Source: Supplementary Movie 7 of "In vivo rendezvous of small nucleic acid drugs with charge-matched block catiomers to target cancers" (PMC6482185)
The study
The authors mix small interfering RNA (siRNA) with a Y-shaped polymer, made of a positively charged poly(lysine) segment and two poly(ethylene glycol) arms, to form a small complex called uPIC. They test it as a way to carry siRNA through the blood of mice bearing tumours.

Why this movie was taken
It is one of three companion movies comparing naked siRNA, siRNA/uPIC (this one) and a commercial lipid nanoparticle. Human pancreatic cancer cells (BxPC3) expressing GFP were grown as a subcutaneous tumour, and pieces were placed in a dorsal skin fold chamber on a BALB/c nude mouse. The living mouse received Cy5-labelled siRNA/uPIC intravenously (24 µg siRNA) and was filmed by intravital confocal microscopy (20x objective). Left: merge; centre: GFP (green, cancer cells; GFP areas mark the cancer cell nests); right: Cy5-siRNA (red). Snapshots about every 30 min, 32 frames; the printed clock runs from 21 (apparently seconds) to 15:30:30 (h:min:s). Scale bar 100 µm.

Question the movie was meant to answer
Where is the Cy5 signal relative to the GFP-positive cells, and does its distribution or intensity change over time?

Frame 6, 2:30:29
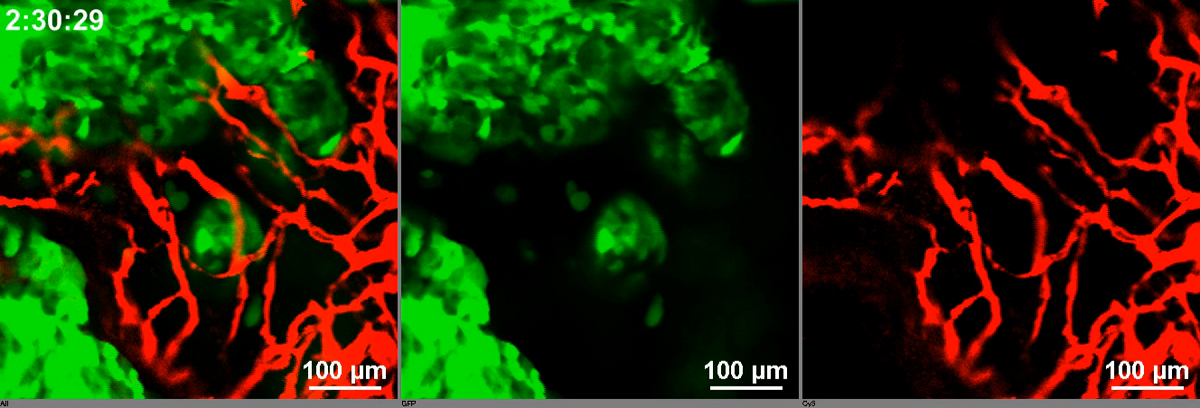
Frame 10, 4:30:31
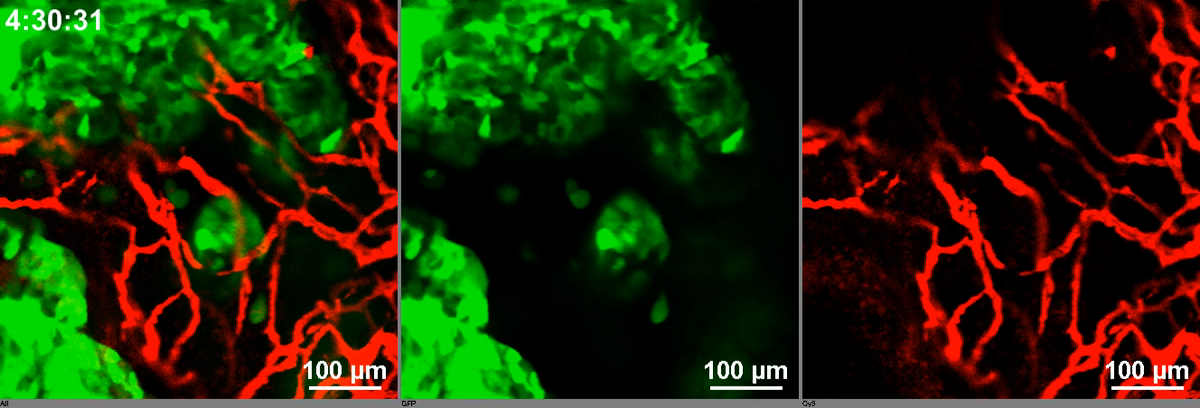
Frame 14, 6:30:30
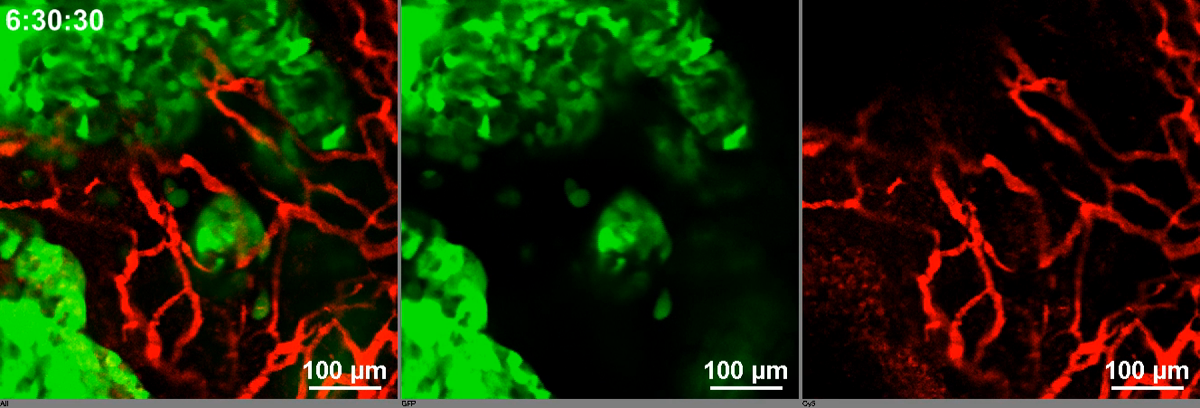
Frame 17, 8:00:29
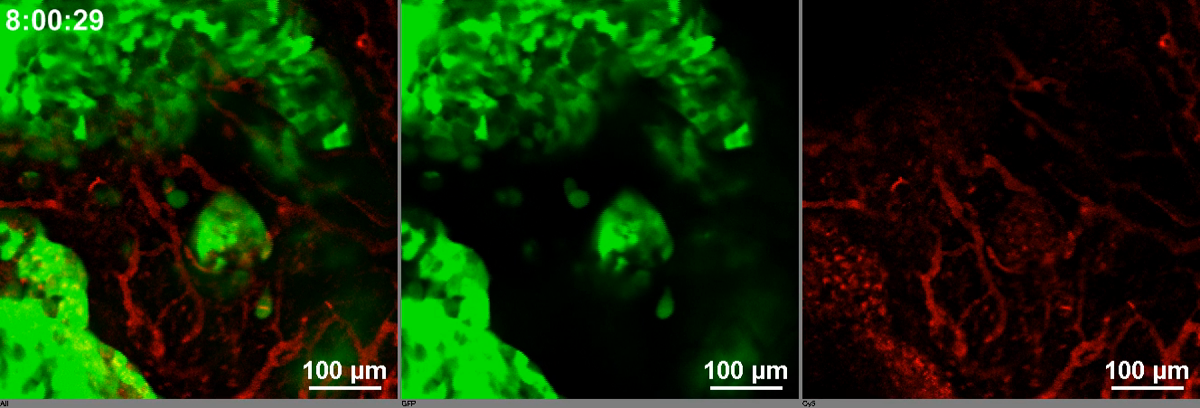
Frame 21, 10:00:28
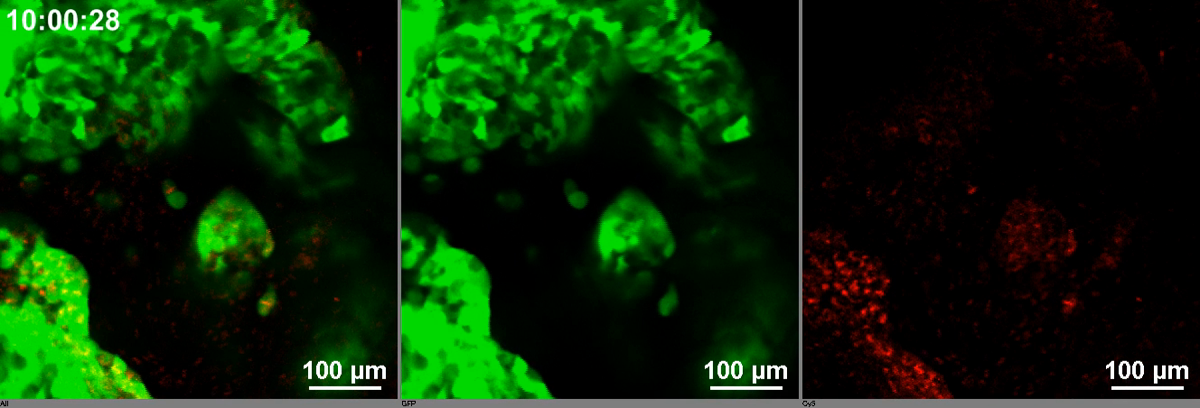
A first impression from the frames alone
Leak-like burst at the bulbous tip of a side branch, with tip loss before the haze and refilling after it. From about 2:00 to 4:30 this thin branch ends in a small bright bulb. At 5:00 the outer part and bulb are already missing, with no obvious haze. At 5:30 a diffuse Cy5 haze with a bright core sits about where the bulb was, and only a stub remains. By 6:00 the haze is almost gone and the branch and bulb are back. Transient focal bursts from tumour vessels are known. A blind-looking tip that empties before the burst and reseals within 30 min would point to a predictable weak site such as a sprout tip or a transiently blocked end. Tissue movement or a vessel turning out of plane is the main alternative.

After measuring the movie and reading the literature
Brief tumour-vessel leak amid small vessels switching flow
In one half-hour frame of one movie a small cloud of the injected drug carrier appears between two tiny tumour vessel branches and has gone by the next; it looks like a known kind of brief vessel leak, and neither its source nor a link to the emptying branch tip is shown.

What cannot be settled. The movie has one plane, one tracer and a frame every 30 minutes, so that the carrier left a vessel, which vessel, and whether the wall resealed are inferences. How often small vessels elsewhere in the field close without a leak was not counted.

What is seen. At 5:30 (frame 12) a smooth Cy5 cloud fills part of the stromal bay between the upper cancer nest and the small islet. The median there is 3 grey levels at 5:00, 33 at 5:30 and 4 at 6:00. Of 8,076 comparable tissue patches in frames 3-19, 12 brighten this way for one frame, and seven of those are this cloud. The first reader's order also holds, once: bulb and outer stalk missing at 5:00, bulb back inside the cloud at 5:30, whole branch back at 6:00.

What it probably is. Local GFP texture drifts steadily and neighbouring vessels stay bright, so a short leak is more likely (about 70%) than defocused vessel light (about 20%). Against this, the upper nest is slightly off in frame 12. A weaker, wider haze in the same bay at 1:00 hints at a leaky area, although haze appeared in the left stroma too. Fading within 30 minutes is expected from diffusion of an 18 nm particle (size; the rest is inference).

Where the weak-tip reading fails. The bulb halved between successive frames three times; a haze followed one of the three. Of two hazes in the bay, the first came while the bulb was first filling, not after a loss. The cloud's centre, stable to 1-2 pixels, lies about 11 µm from the bulb and about as far from the end of a second blind-looking side vessel. That vessel was dark from 3:00 to 4:30 and refilled to saturation at 5:00, as the bulb vanished. The bulb also ignores its supposed supply: bright at 3:00 with a dim base, dim at 5:00 with a saturated one. A vessel turning out of plane fits better than a sealed tip.

Other movies. None of three opened can test this.

Print. The source paper does not show it: Supplementary Fig. 11b skips 5:30 and Fig. 3 measures cancer nests. The nearest paper I opened, PMC10674452, describes spontaneous tumour-vessel leakages. A 2016 paper on vascular bursts with shared authors I know only by title.

Verdict: the cloud and its order are real in the pixels. One event is a new case of a known kind; the tip mechanism is not supported by the counts.

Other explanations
1. Defocused light from a vessel moved out of plane (about 20%). For: upper-nest GFP 0.980 for frames 11-12, 0.982 for 12-13, 0.979 for 11-13, so frame 12 sits slightly off; branch base looks broken up; small vessels appear and vanish. Against: local GFP drifts steadily; nearby vessels look equally sharp; the only frame 12 hits in the haze test are this patch.
2. Movement during the scan (about 5%). For: ragged branch base in frame 12. Against: motion displaces edges and would not add a smooth 50 µm halo.
3. Sprout tip or blocked end that empties, bursts and reseals - the first reader's reading (about 10%, a subset of the leak reading). For: the order tip loss, haze, refill is in the frames. Against: 1 of 3 bulb losses was followed by haze; 1 of 2 bay hazes was preceded by tip loss; haze off-centre; bulb independent of base; another blind-looking vessel refills in the frame before.
4. Chance order: small vessels in this bay empty and refill repeatedly; with 1 event this is not excluded and the counts above favour it.
5. Display noise or compression: unlikely, given size and 12 of 8,076 hits with seven in this patch.

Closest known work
Nearest opened: PMC10674452 (passages read): spontaneous microleakages and macroleakages of liposomes and magnetite particles from 4T1 tumour vessels by intravital microscopy, with or without neutrophils. Same: focal leak spreading into tissue. Differs: tumour and carrier; the passages read do not report a vessel end emptying before or refilling after. Left as new: only the single order of events here (bulb lost, side vessel refilled, then haze), seen once.
Matsumoto et al. 2016, Nat. Nanotechnol., "Vascular bursts enhance permeability of tumour blood vessels and improve nanoparticle delivery": NOT opened; title and authors seen in the reference list of PMC7917988 (passage read). By title the same class of event; whether it describes tips or flow changes before bursts is unchecked, so even the order may be known.
PMC5709745 (passages read): glioma sprouting, unperfused segments and leakage; no single leak event tied to a vessel end in the passages read.
PMC6402396 and PMC9960641 (searched for burst/eruption): no match.
A search for leak at sprout tips returned no title or opening on this.

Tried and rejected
Whole-field tile-spike search: dominated by vessels flickering, replaced by the dark-before-and-after test, which finds the visible frame 12 haze. Phase correlation on Cy5 for frame 2 is meaningless because frame 1 is black. Radial profiles fall off from both the bulb and the side-vessel end, so they cannot choose a source; the two-dimensional fit, with vessel masks of 3-7 px and with or without bright cores, kept the centre at rows 155-156, cols 245-248. Movie 4 as normal-vessel control dropped because its flickers look like motion. Movies 6 and 8 cannot serve as negatives. Not run: a field-wide count of small-vessel closures without haze.

